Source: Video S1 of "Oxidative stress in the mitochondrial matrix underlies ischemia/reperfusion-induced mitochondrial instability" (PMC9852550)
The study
The authors cover part of a cultured sheet of neonatal rat ventricular myocytes with a glass coverslip, which restricts oxygen and nutrients and traps metabolites (ischemia), then lift it (reperfusion). They ask how mitochondrial inner membrane potential, oxidative stress and calcium behave.

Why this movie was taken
It is the whole-monolayer view of the ischemic period; no drug treatment is mentioned. Cells are loaded with a high dose of the dye TMRM (2 µM, 2 h), so it works in dequench mode: brighter signal means mitochondria have lost membrane potential (depolarized). Filmed with a macro fluorescence microscope; single panel, shown here as white on black. The monolayer is 22 mm across; the coverslip placed on its centre is 15 mm across. In this protocol cells are kept at 37 °C and paced at 1 Hz, ischemia lasts 60 min, and images are typically taken every 1 min; the exact timing of this file is not stated and no clock is visible in the frames supplied.

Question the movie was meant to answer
Does mitochondrial membrane potential change across the monolayer during coverslip ischemia, and if so, where and when?

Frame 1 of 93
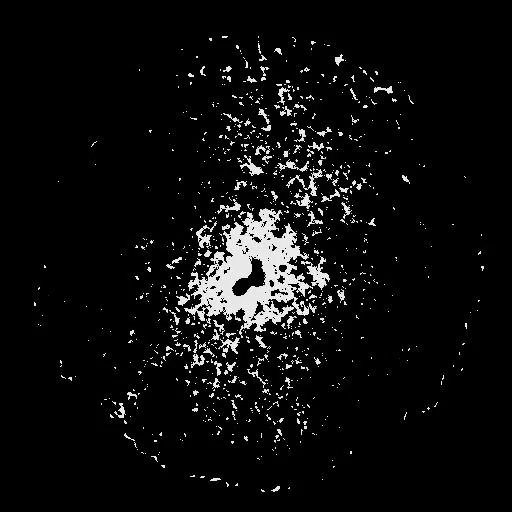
The system is a sheet of neonatal rat ventricular myocytes, electrically joined through gap junctions so that each pacing stimulus can spread as a wave of excitation, calcium release and contraction. Their mitochondria pay for this: the respiratory chain uses oxygen to pump protons out across the inner membrane, and the resulting potential drives ATP synthase. That potential also concentrates cationic TMRM in the matrix, here so densely that it quenches itself; depolarized mitochondria release dye, which then fluoresces more. The coverslip will cut oxygen and substrate supply and trap acid, potassium and other metabolites over the central 15 mm, testing how long, and where, the potential holds.

Most of the sheet is below the display cutoff, as expected if its mitochondria are polarized and their TMRM quenched. Scattered signal traces the rim of the culture, and a dense patch roughly 5–6 mm wide lies near the centre, much smaller than the coverslip's footprint. This patch may be cells already depolarized, but denser cells, heavier dye loading or uneven illumination could also lift it over a near-binary cutoff. The sharp-edged void inside it is probably a cell-free gap or a display artefact. One frame cannot separate these, so this pattern serves as the starting reference.

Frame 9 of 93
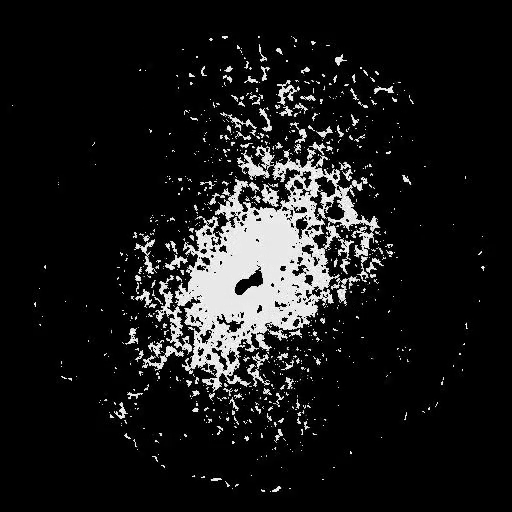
Mitochondria across the middle of the sheet are probably losing inner membrane potential and releasing quenched TMRM. The central patch has filled in almost solid, and a mottled zone has grown outward around it, mainly along one diagonal, to roughly 12-13 mm, approaching the coverslip's width. The rim and the far uncovered ring have hardly changed, so a uniform rise in lamp or exposure is unlikely to explain so large a central gain. Sparse specks have, however, multiplied beyond one end of the diagonal, so a little of the early gain falls at or outside the expected coverslip edge. Cells under the centre lie farthest from fresh medium, so respiration there probably exhausts oxygen first and proton pumping slows. The outward spread need not be a signal passed between cells: a graded loss of potential crossing a fixed cutoff at different times would look the same.

Small dark islands persist inside the mottled zone, either cells still holding potential, perhaps by running ATP synthase in reverse, or gaps and poorly loaded cells. The void has lost one arm and about 40% of its area, so my earlier cell-free reading cannot hold for all of it.

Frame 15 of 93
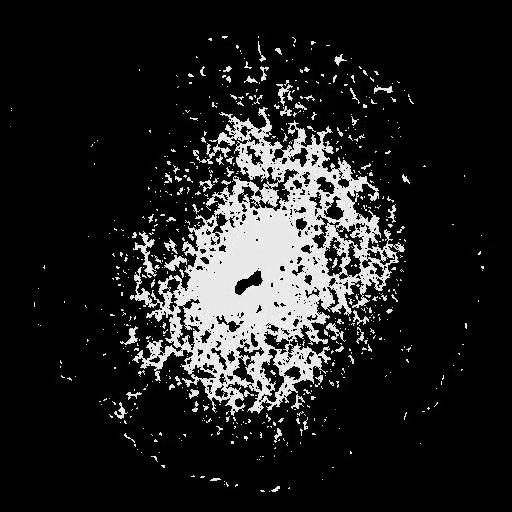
Mitochondria across more of the covered sheet are probably depolarizing, and the affected area is starting to fill the coverslip's footprint from the centre outward. One flank that stayed dark beside the earlier diagonal has lit up sharply, its bright share rising from about one sixth to two fifths, and the ends have extended, giving a mottled area about 14 mm long but only 9-11 mm across. The opposite flank remains mostly dark, about one fifth bright, so depolarization is not yet even around the centre, perhaps because of uneven coverslip contact or cell density.

Myocytes in the outer ring remain mostly dark, and some specks beyond one end have faded, so they probably still respire. Cells just inside the coverslip's edge can draw oxygen from that ring, which could explain why they follow the centre. Under the cover, reversed ATP synthase may delay the loss until glycolytic ATP runs short, but this movie cannot show that.

The gain came in two jumps separated by near-identical images, as expected from repeated video frames rather than pulses of depolarization. Several larger dark islands have kept their positions, favouring gaps or poorly loaded cells; smaller ones have filled, consistent with cells depolarizing later.

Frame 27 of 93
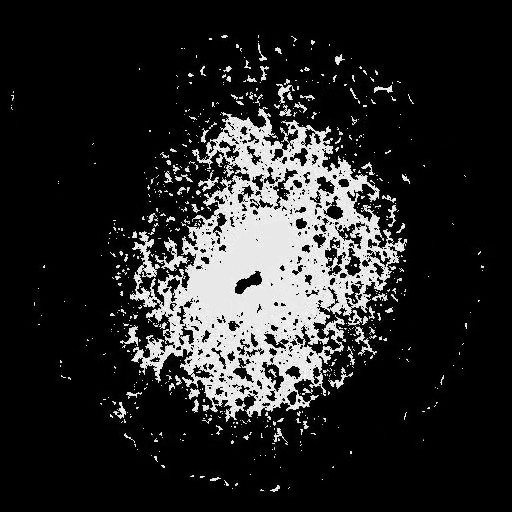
Under the coverslip, more mitochondria are probably losing potential, at about a quarter of the earlier rate. The outer limit of the affected territory has almost stopped moving, but behind it the densely lit zone is still creeping outward, its average width growing from about 10.3 to 11.4 mm. The gain is strongest in the recently lit flank and toward the two ends next to it, while the flank that has lagged stays mostly dark. Along part of the recently lit side the outline has sharpened into a clean arc, as expected if the coverslip's edge sets the limit. Myocytes just beyond it remain dark although gap junctions probably join them to the affected cells, which favours local loss of oxygen over a signal that spreads freely through the sheet.

Late-filling cells probably had a little more oxygen or glycolytic ATP, or started with less dye and crossed the cutoff later. This display cannot show whether cells already above the cutoff are still depolarizing. The central void and the largest rounded islands narrow only slightly, so gaps or poorly loaded cells remain likely for the islands; the void remains unexplained.

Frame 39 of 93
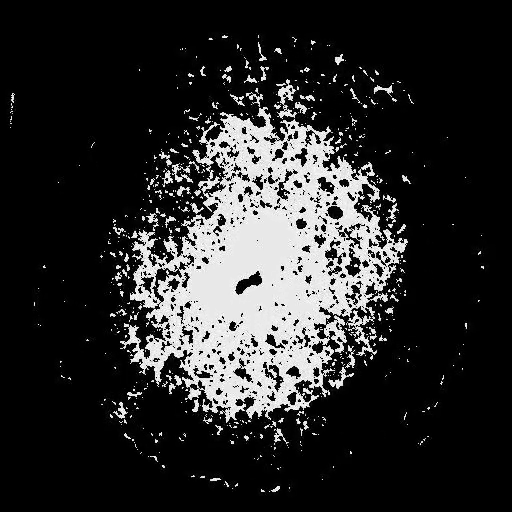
Mitochondria under the coverslip are in a slow but steady phase of probable depolarization, adding bright area at nearly the same pace as over the previous interval. The outer limit barely moves, yet the dense zone behind it keeps advancing toward that limit: at one end of the disc its half-filled margin moves from about 4.75 to 6.5 mm from the centre. Small dark islands around the central patch shrink or vanish, and the slowest flank thickens from about a quarter to a third bright. The last holdouts probably had more residual oxygen or glycolytic ATP, although slow dye redistribution or slight drift in brightness could also lift cells near the cutoff.

The limit is nearly fixed, as expected where oxygen entering from the uncovered ring is consumed within a short distance of the coverslip's edge. Myocytes farther out show no general rise. Sparse specks just beyond the edge do increase by about a third, largely in one step, so some depolarization at the margin or a small brightness change is possible.

Covered cells that were already bright have stayed so, giving no sign of widespread repolarization or of enough dye leaking out to drop them below the cutoff; smaller changes would be hidden. The larger rounded islands and the central void persist, slightly narrower.

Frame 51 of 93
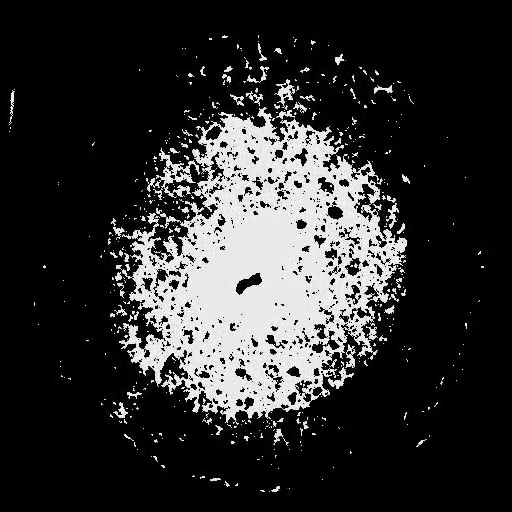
Covered myocytes remain in the slow phase, with more mitochondria probably losing potential as the filled zone advances toward a nearly fixed outer limit. Bright signal grows from about 64% to 70% of the covered area. Dark islands bordering the central patch have shrunk or closed, and the slowest flank has thickened from about 35% to 44% bright, its half-filled margin moving outward from about 3.75 to 5.5 mm from the centre. Depolarization there still runs from centre to edge, only later than elsewhere.

Specks in the uncovered ring have thinned slightly over the same interval, which weakens the drift explanation I offered earlier, since a uniform brightening would have raised them too. Slow dye redistribution remains possible, as does scattered light from brightening neighbours eating into the islands' margins.

The stable limit suggests that oxygen reaching the outermost covered cells still roughly balances what they consume, sparing the ring despite its probable gap-junction coupling to depolarized cells. Covered cells already above the cutoff show no widespread return below it, so nothing here suggests general recovery of potential. The largest rounded islands and the void persist, still best treated as places this display cannot report on.

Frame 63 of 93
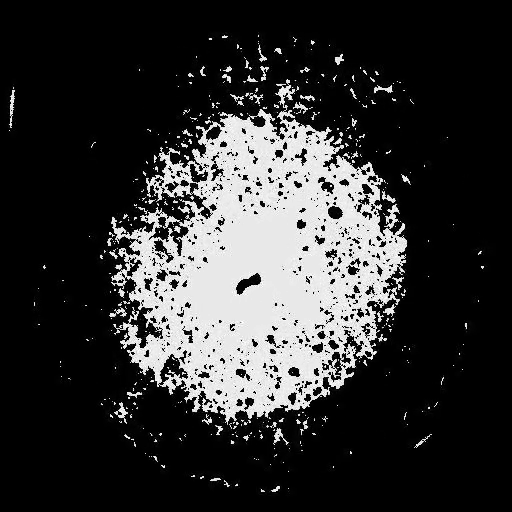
Covered myocytes are still in the slow phase: more mitochondria are probably losing potential, at an undiminished pace, inside a territory whose outer limit has scarcely moved. Bright signal rises from about 70% to 77% of the covered area. The gain is uneven but occurs all around the disc. It is largest on the slowest flank, which goes from about 44% to 55% bright, and on the opposite flank and side, where dark islands between the solid centre and the edge keep shrinking or breaking up. The sectors that filled first gain least, as expected if few cells there were left to cross the cutoff.

Very few covered cells drop back below the cutoff, more than ten times fewer by area than rise above it, so there is no sign of recovered potential or of dye loss large enough to hide depolarized cells.

The different timing around the disc probably reflects locally different oxygen or glycolytic reserve, perhaps from an unevenly seated coverslip. Uncovered myocytes show no general rise, so depolarization still appears confined by local supply. The void and largest rounded islands persist, slowly narrowing.

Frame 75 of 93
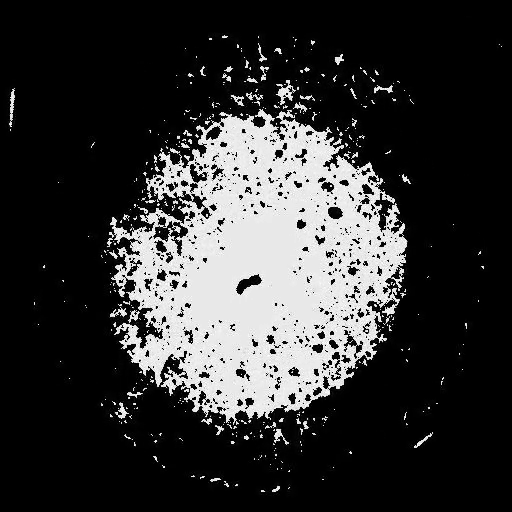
Depolarization under the cover is probably slowing further: bright signal grows from about 77% to 80% of the covered area, less than half the gain of the previous interval. Most mitochondria that can readily cross this cutoff have apparently done so. The remaining gain is spread around the outer part of the disc. The slowest flank, still patchy near its edge, continues to gain, from about 55% to 59% bright, but more of its specks now also drop out, as expected of cells lying close to the cutoff.

The slowing probably means that most cells far from oxygen have already lost enough potential to cross, leaving those near the edge still partly supplied by the ring. It could also reflect a display that is saturated in the centre, where further loss of potential or dye would not show. The affected territory keeps its outer limit and the uncovered ring shows no general rise, so prolonged depolarization under the cover has not visibly spread to neighbouring cells. Covered cells show no widespread dimming that would suggest recovery.

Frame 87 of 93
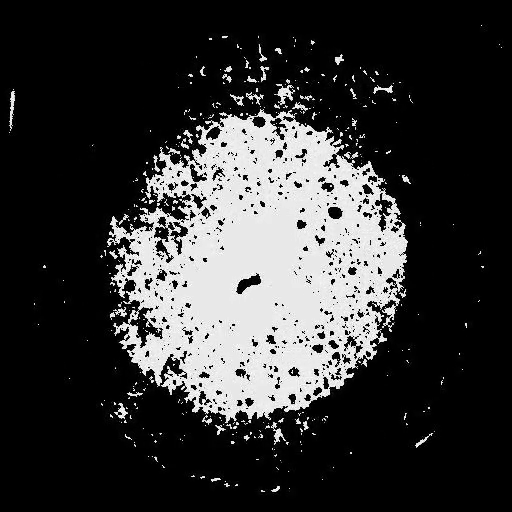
Covered myocytes show a small further rise and then a pause, with most of the mitochondria under the coverslip probably still depolarized. Bright signal goes from about 80% to 82% of the covered area by frame 81 and then stays level. A few fine dark specks near the edge have closed, most clearly on the slowest flank and on the opposite flank, but others flicker in and out around the cutoff. The outer limit holds, the uncovered ring shows no general rise, and the larger islands and void are nearly unchanged. A display this close to binary cannot say whether the pause is a true halt in depolarization or a balance between slow loss of potential and slight dimming.

Sustained signal suggests that oxygen supply has not been restored, since widespread repolarization should pull dye back into the matrix, quench it and darken the sheet. It also shows that most released TMRM has not escaped far enough to drop these cells below the cutoff.

The steady limit still fits a balance between oxygen diffusing in from the ring and its consumption by the outermost covered cells.

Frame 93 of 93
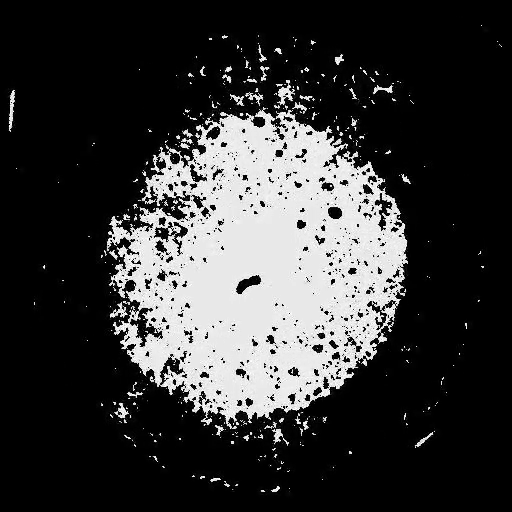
Covered myocytes end the movie with most of their mitochondria probably still depolarized, no sign of recovery, and no complete plateau. After the pause, bright signal rises again from about 82% to 84% of the covered area, as much in these few frames as over the whole previous interval. Fine dark specks close all around the outer disc, most on the slowest flank, which reaches about two thirds bright. These could be cells near the cutoff losing potential. The uncovered ring also gains a few isolated specks, about 8% more, so slight brightness drift or noise may account for part of the rise.

Across the movie, signal advanced from the centre outward like a slow wave, early in some sectors and late in one, then filled in without clearly passing the coverslip's edge. That favours a local shortage, probably of oxygen, over depolarization relayed freely between coupled cells, though trapped metabolites could contribute and a relay confined to starved cells is not excluded. The signal never fell broadly, so reperfusion is not evident here. How far potential fell, and whether the cells remained viable, cannot be read from this display.

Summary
Neonatal rat ventricular myocytes use oxygen-driven proton pumping to maintain the mitochondrial potential that holds TMRM concentrated and quenched. A coverslip limits the supply, so mitochondria that lose potential release dye and brighten. The file has no stated timing, so times here are frame numbers; it holds 32 distinct images, nearly all shown for three frames.

At frame 1, signal above the display cutoff formed a central patch of about 5-6 mm, plus scattered specks. By frame 9, a mottled zone had spread along one diagonal to 12-13 mm, and by frame 15 it was about 14 mm long but 9-11 mm across, with one flank still mostly dark. From then on the outer limit barely moved while the dense zone behind it kept advancing toward that limit, last on the slow flank. Filling was steady from frame 15 to 63 and slower afterwards, paused around frames 81-87, and had not fully stopped by frame 93, when about 84% of the covered area was bright. There was no broad recovery, and the far uncovered ring never rose generally. The pattern fits a slow centre-to-edge wave of probable depolarization where oxygen consumption outstrips supply, though trapped metabolites could contribute and neither was measured.

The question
The movie answers partly. Where is clear: comparing frame 1 with frames 51-93, the TMRM signal rises across a disc 14-15 mm wide, matching the 15 mm coverslip, while most of the surrounding ring shows no such rise. In dequench mode this indicates mitochondrial depolarization under the cover, and it runs outward: of the places bright at the end, those at the centre were already bright at frame 1, while those near the edge typically crossed at frames 27-30. When is only relative: about half of the total rise under the cover occurs by frame 15, 80% by frame 51 and 94% by frame 75. If the images were the protocol's typical 1 min apart, the file would span about 31 min and half the rise would take about 5 min, but that interval is not confirmed. The movie's legend calls the depolarization partial; how much potential was lost, and whether cells fell suddenly or gradually, cannot be read from a near-binary display. The patch already present in frame 1 leaves the true baseline uncertain.

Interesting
1. Rounded dark islands, the largest isolated one about 0.65 mm wide at the end, persist inside the disc (frames 15-93) while slowly narrowing; the central void also loses about 60% of its area from frame 1. They could be non-myocyte clusters holding potential on glycolytic ATP, cell-free gaps narrowed by scattered light, or trapped bubbles supplying oxygen. Confidence is high that they persist and narrow, low on identity. Brightfield images, staining for vimentin and α-actinin, and a final FCCP pulse would separate these.

2. One flank lags throughout: about one fifth bright at frame 15 and two thirds at frame 93, when other sectors reach 83-91%. Cells there may receive more oxygen under a tilted coverslip, or differ in density or dye loading. Confidence is high that the asymmetry is real, low on cause. Rotating the coverslip in repeat experiments and mapping oxygen with a phosphorescent probe would test it.

3. The uncovered ring behaves differently near and far. Sparse specks just outside the edge roughly double in area from frame 1 to 93, mostly at one end, while those farther out thin by about 14% between frames 51 and 87. Partial oxygen depletion or scattered light could raise the near specks; dye loss, bleaching or increased quenching could thin the far ones. Confidence is low. Raw intensities from a monolayer without a coverslip, plus FCCP at different times, would distinguish these.

